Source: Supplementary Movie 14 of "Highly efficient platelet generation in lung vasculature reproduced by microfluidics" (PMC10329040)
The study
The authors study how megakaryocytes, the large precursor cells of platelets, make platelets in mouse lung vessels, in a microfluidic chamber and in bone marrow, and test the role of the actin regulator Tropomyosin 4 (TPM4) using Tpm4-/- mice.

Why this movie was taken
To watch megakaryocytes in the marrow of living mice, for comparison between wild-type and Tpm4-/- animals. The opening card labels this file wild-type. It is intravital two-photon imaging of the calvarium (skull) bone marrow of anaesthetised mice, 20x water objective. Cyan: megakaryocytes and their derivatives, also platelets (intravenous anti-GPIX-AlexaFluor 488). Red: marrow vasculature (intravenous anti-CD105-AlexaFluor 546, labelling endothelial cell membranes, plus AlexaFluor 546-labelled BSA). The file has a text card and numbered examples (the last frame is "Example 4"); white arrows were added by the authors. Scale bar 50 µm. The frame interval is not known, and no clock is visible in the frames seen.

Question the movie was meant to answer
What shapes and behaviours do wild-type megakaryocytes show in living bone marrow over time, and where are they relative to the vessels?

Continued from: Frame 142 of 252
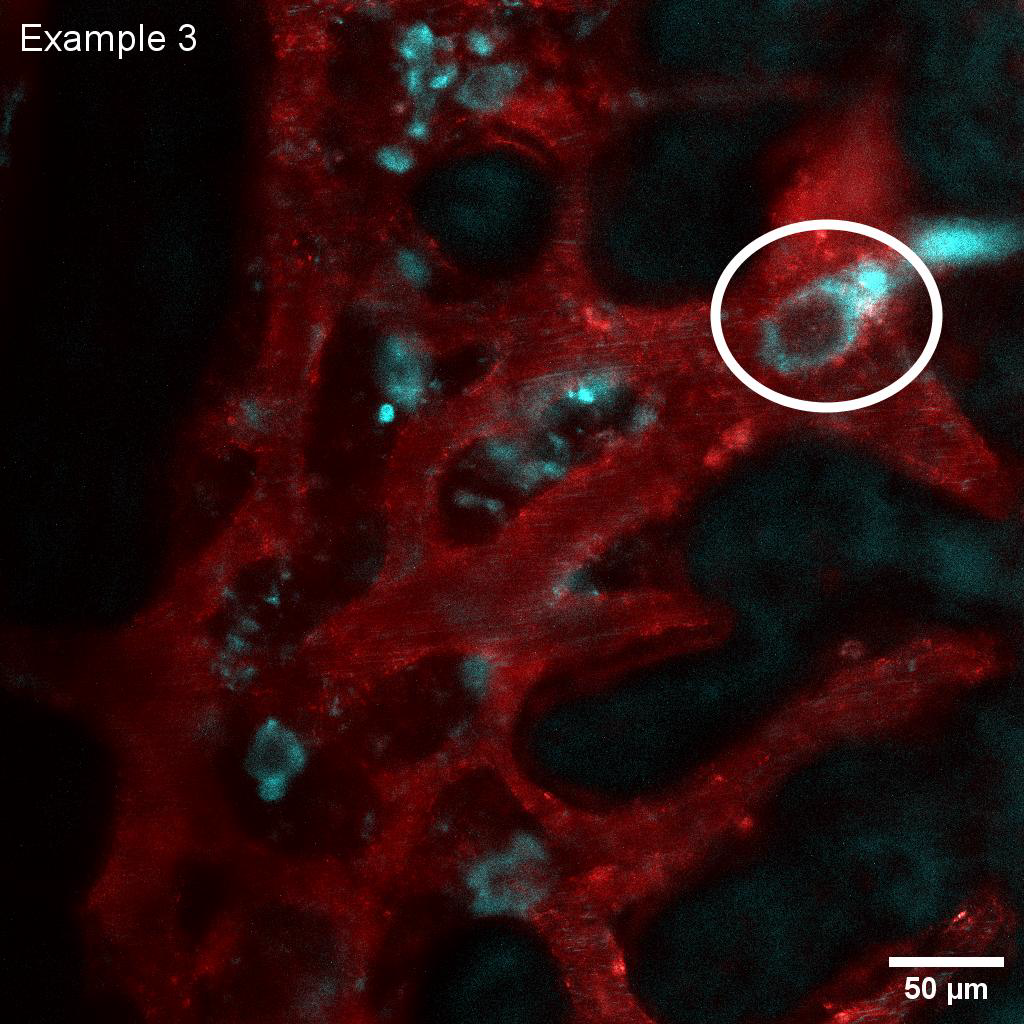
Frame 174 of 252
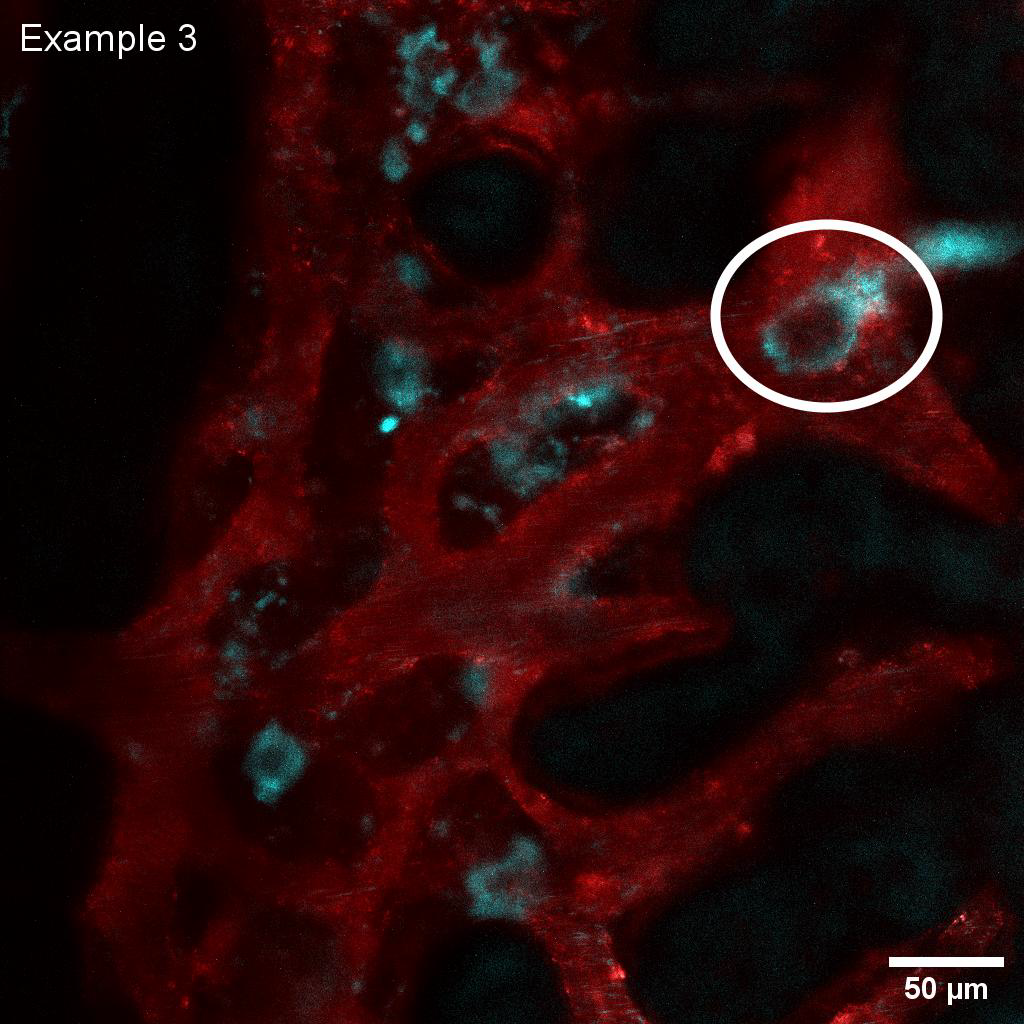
The circled megakaryocyte stays put at the sinusoid junction while blood moves past it, so it is probably held in place rather than drifting freely. Its GPIX-bright rim and dim centre persist, but the compact knob at one pole gradually loosens into a broader, ragged patch, mostly in the first half of the interval. This suggests local spreading or ruffling of surface membrane, probably with actin remodelling; the cell forms no long proplatelet and visibly sheds nothing. The thick GPIX-positive body beyond the knob also stays, compatible with an anchor or a stationary neighbour. The cell's centre shows less vessel label by the end, so a small focal change may contribute, and its position inside the lumen remains unproven.

A GPIX-positive streak appears briefly in the adjoining sinusoid, as expected for a platelet or fragment smeared by flow during scanning. In the upper cluster, rounded lumps give way to more continuous, ring-like outlines, so these may be intact megakaryocytes cut at changing depths rather than fragmenting ones.

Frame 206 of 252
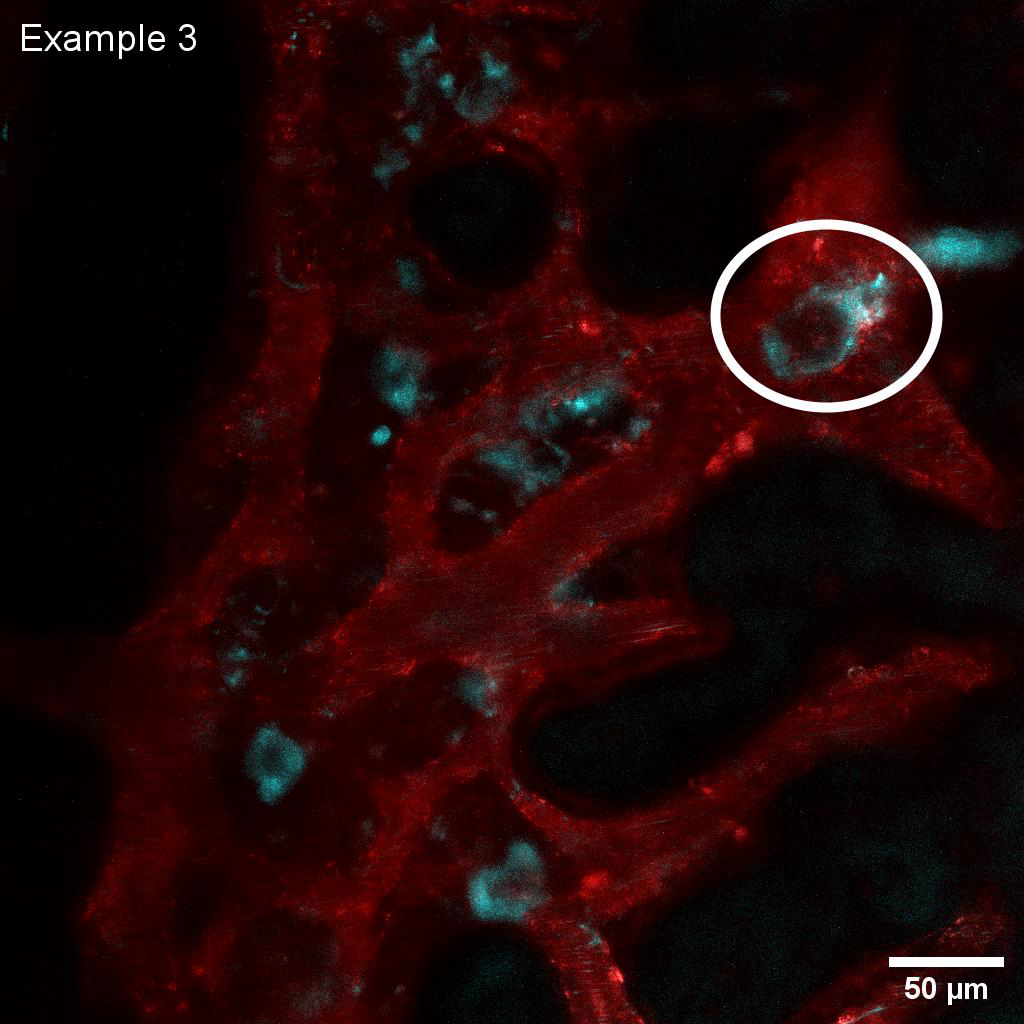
The circled megakaryocyte remains held at the sinusoid junction and keeps reshaping one pole, without releasing visible material. Its GPIX-rich patch, broad and ragged at first, changes gradually and by the end narrows into an uneven extension roughly 20 µm long with a small bright tip. The dim centre and thin rim persist, so most of the cell body is not being drawn into proplatelets. Probably the cell is rearranging surface membrane and cortical actin where it grips the vessel wall. Vessel label overlaps GPIX more strongly along this pole, as close endothelial contact or trapped plasma could produce, but one plane cannot separate these.

The thick GPIX-positive body beyond the pole stays still, with no clear bridge to it, which weakens my suggestion that it belongs to the same cell.

Across the marrow, a small GPIX-positive body at a sinusoid edge shifts by about 5 µm, mostly late. That is too little for a platelet carried freely by blood; it may be a lodged fragment or a labelled cell creeping along.

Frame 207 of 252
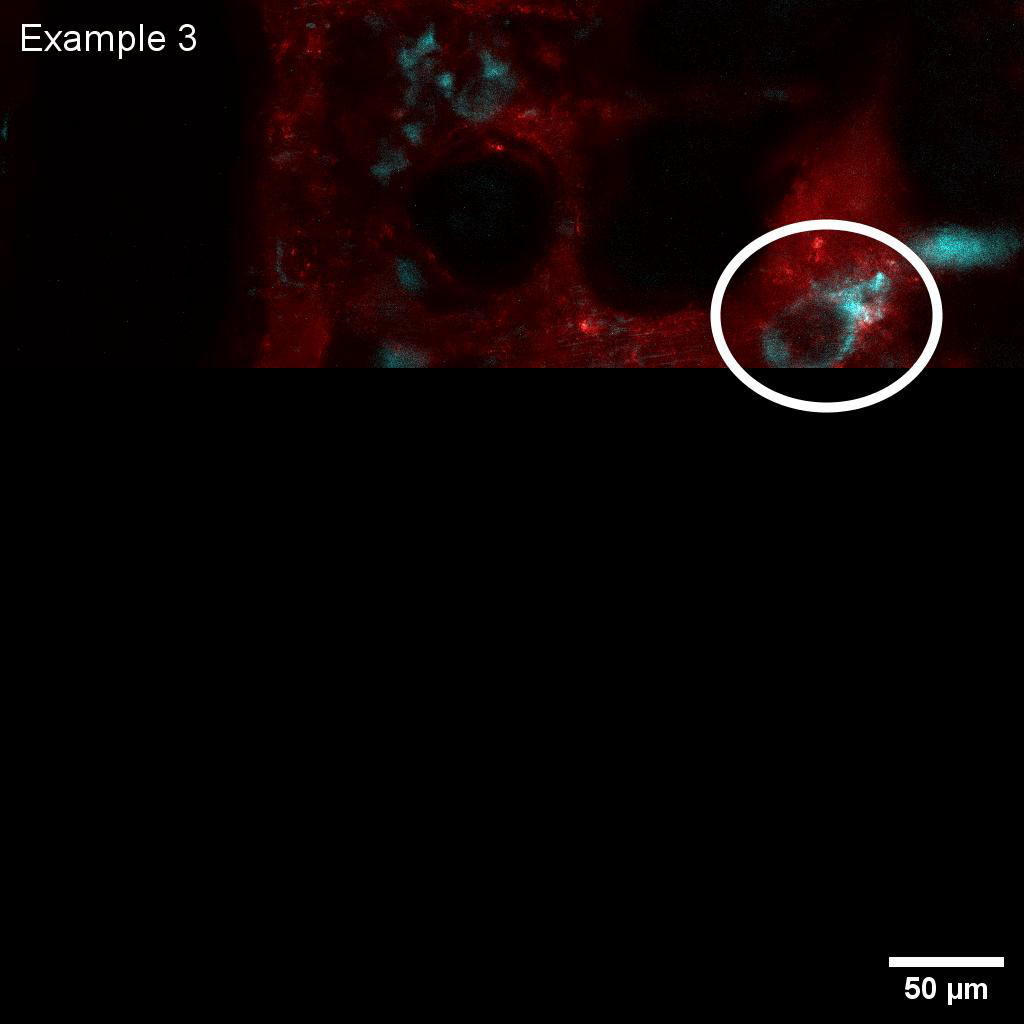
The circled wild-type megakaryocyte does not visibly change in this last, incomplete scan of Example 3, so it ends the sequence still held at the sinusoid junction. Only the upper third of the field was recorded before scanning stopped, so the blank remainder is missing data and not a loss of cells or blood flow. In the part that was scanned, the cell keeps its thin GPIX-positive rim, dim centre and uneven extension with a small bright tip, and the thick GPIX-positive body beyond that pole is also unmoved. The rim's far edge falls at the scan limit and cannot be judged.

Example 3 therefore closes with one pole remodelled but no long proplatelet and no visible release. That fits a megakaryocyte that probably grips the vessel wall while rearranging its surface, though whether it would later have shed fragments or entered the blood whole is left open.

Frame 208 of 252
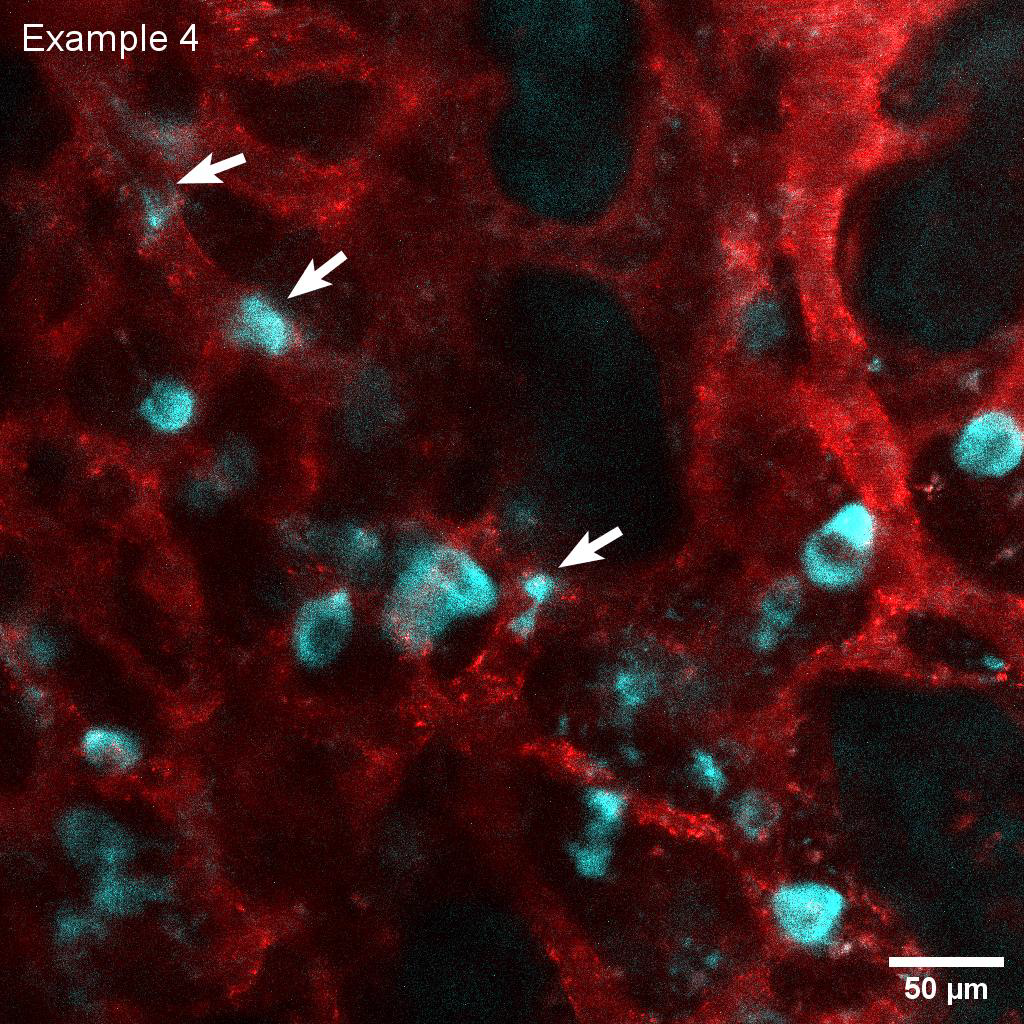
The movie has cut to a fourth wild-type field, so Example 3's megakaryocyte cannot be followed further. Here wild-type megakaryocytes are numerous and range from rounded cells to small, irregular pieces, probably a mix of maturation and release states.

Beside a broad sinusoid, one cell about 40 µm long concentrates GPIX in a cap facing the vessel, with a dim, probably nuclear, centre behind it. This suggests reserve membrane polarised toward the wall, though a neighbouring cell overlapping that pole could look similar.

The arrows pick out three forms: ragged material along a sinusoid, a compact blocky cell about 25 µm across, and a two-lobed body about 25 µm long near a large, lobed megakaryocyte. The last could be a protrusion or a fragment already cut free, since no bridge to the large cell shows in this plane. The large, smooth areas with faint signal are probably bone, not giant megakaryocytes. Growth and release can only be judged from later frames.

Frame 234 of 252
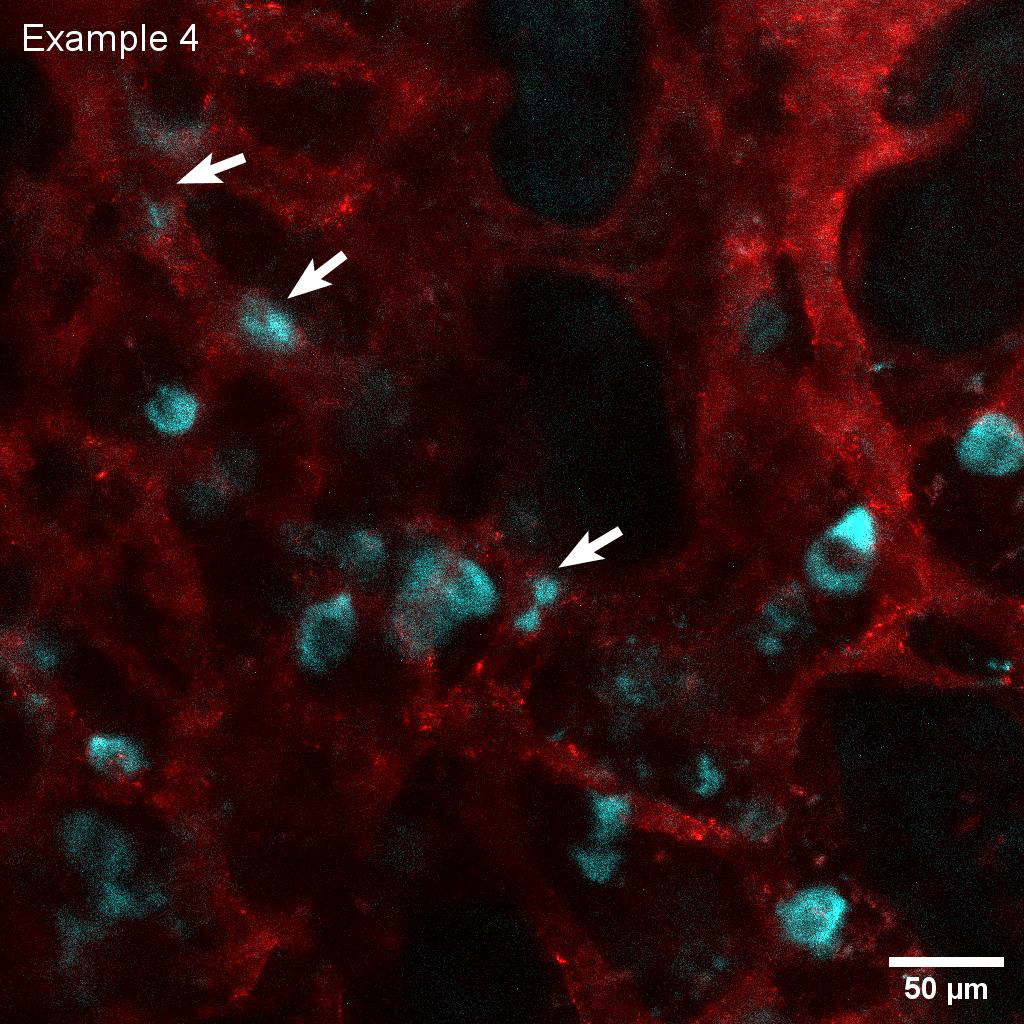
Two of the arrowed megakaryocyte structures now give up material, while most other cells stay in place. The ragged body along the sinusoid is drawn out into a thin strand that reaches roughly 20 µm along the vessel by about frame 215, then fades, leaving a smaller, compact body. Around the same vessel, the blocky cell resolves into two parts and one part stretches to a point. Between frames 224 and 225 that part, about 10–15 µm across, is lost and does not return, while the rest of the cell and its round neighbour barely change.

In the same frame, the ragged body about 50 µm away swells and brightens, then returns to its former size in the next. The simplest reading is that the lost piece detached, entered the connecting sinusoid and was caught for a moment as it passed, but the transit itself is not seen. Both changes look like release into the vessel.

The two-lobed body next to the large lobed megakaryocyte stretches from about 28 to 31–34 µm as its waist fades from view, then shortens to about 27 µm with a thin bridge visible again, so the halves probably never separated. Cytoskeletal remodelling or cortical constriction could produce this dumbbell shape, and there is still no bridge to the large cell.

The polarised cell keeps its GPIX cap facing the broad sinusoid, so this is a stable asymmetry, though the cap does not extend through the wall in this plane. General dimming of both labels contributes to fainter outlines.

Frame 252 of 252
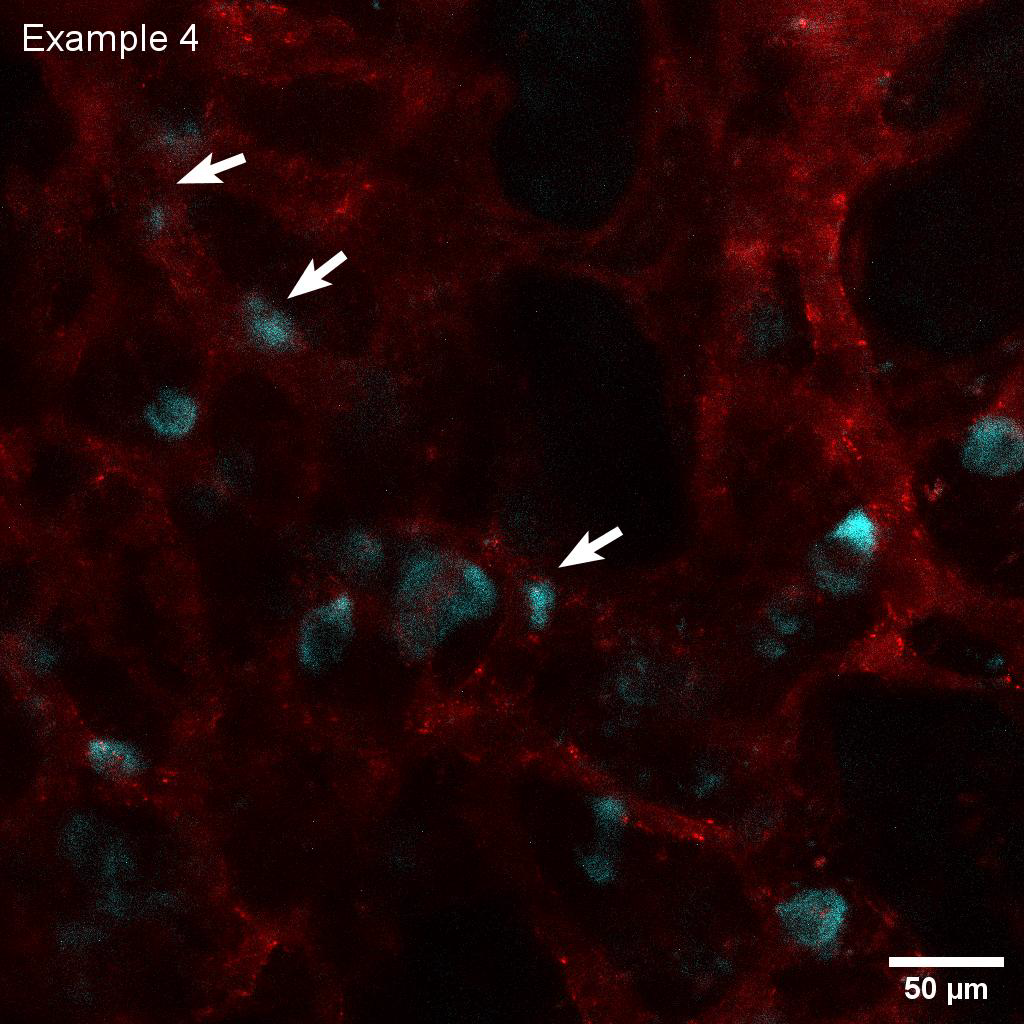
The arrowed two-lobed body pulls itself back together instead of dividing. Its waist thickens, mainly in the second half of the interval, and the dumbbell turns by about 30° and shortens from about 27 to 20 µm, ending as a single compact piece with a short, fainter tail. This supports the lobes having stayed connected and argues against constriction completing a split. Barbell-shaped preplatelets are known from marrow sinusoids [PMC7614665], but this body is large for one and may be a bigger fragment or part of a protrusion. Rotation out of the plane could also shorten it, and no link to the large megakaryocyte appears.

The blocky cell, having lost one part, and the ragged sinusoidal body release nothing further that can be seen. The other wild-type megakaryocytes hold position. The polarised cell keeps its GPIX cap toward the sinusoid without visibly crossing the wall. Both labels fade strongly across the field, probably from bleaching or signal loss, so dimmer cells need not be shedding membrane.

Across the four examples, most megakaryocytes stayed put and remodelled locally; release-like loss of threads or larger pieces appeared in Examples 1 and 4 only.

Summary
Megakaryocytes mature beside marrow sinusoids. From other work, they store membrane internally and push protrusions into the blood, as thin microtubule-driven proplatelets in culture but mostly as large protrusions without microtubule bundles in mouse marrow [PMC6211653]; actin shapes and anchors the cell. The frame interval is unknown, so times are given as frames.

In Example 1 (37–76), most wild-type cells held position. A GPIX-positive body about 33 µm long on a sinusoid grew a thread to about 25 µm (41–47), which detached and was lost by frame 53. The body itself then crept along the vessel, split and was gone by frame 72. A neighbouring curved process persisted. In Example 2 (77–141), one short protrusion grew brighter without lengthening, and an angular cell became round. In Example 3 (142–207), a cell at a sinusoid junction stayed put while its bright knob loosened, then narrowed into an uneven extension. In Example 4 (208–252), a ragged body drew out a strand (210–217), a blocky cell lost one part between frames 224 and 225, and a two-lobed body stretched, then compacted.

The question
The movie answers partly. Wild-type megakaryocytes are mostly rounded, oval or lobed, with fewer carrying knobs, curved processes or strands. They mainly stay put and remodel locally. Release-like events appear in Examples 1 and 4, as thin threads and as whole pieces 10–30 µm long; where the material goes is not seen. Many cells abut sinusoids (frames 37, 77, 208), while others lie between vessels in this plane. One appears to lie within a sinusoid junction (frames 142–207). Single planes cannot prove wall crossing or position inside the lumen, focal shifts mimic some changes, and without a clock no rates per minute can be given. The matching Tpm4-/- movie also shows strands along sinusoids and fine processes, but nothing was counted, so no difference can be claimed.

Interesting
First, one body releases in two modes (frames 41–72): a thread, then the whole remainder in pieces. The thread could be a true proplatelet and the rest a large fragment whose anchor failed, or both could be membrane drawn out by flow. Confidence is high for the losses and low for the mechanism. A tubulin reporter with flow measured in the same vessel would test both.

Second, as the blocky cell loses a part (frame 225), the ragged body about 50 µm away swells for that one frame. A shed piece may have passed or lodged briefly there. The coincidence is clear, but the transit is not seen. Faster scans of the connecting vessel would settle it.

Third, the two-lobed body reshapes reversibly (frames 208–252). It could be a large preplatelet-like fragment, or a protrusion whose link lies out of plane. Confidence is moderate for the reshaping and low for its identity. Fast z-stacks would show whether a link exists.

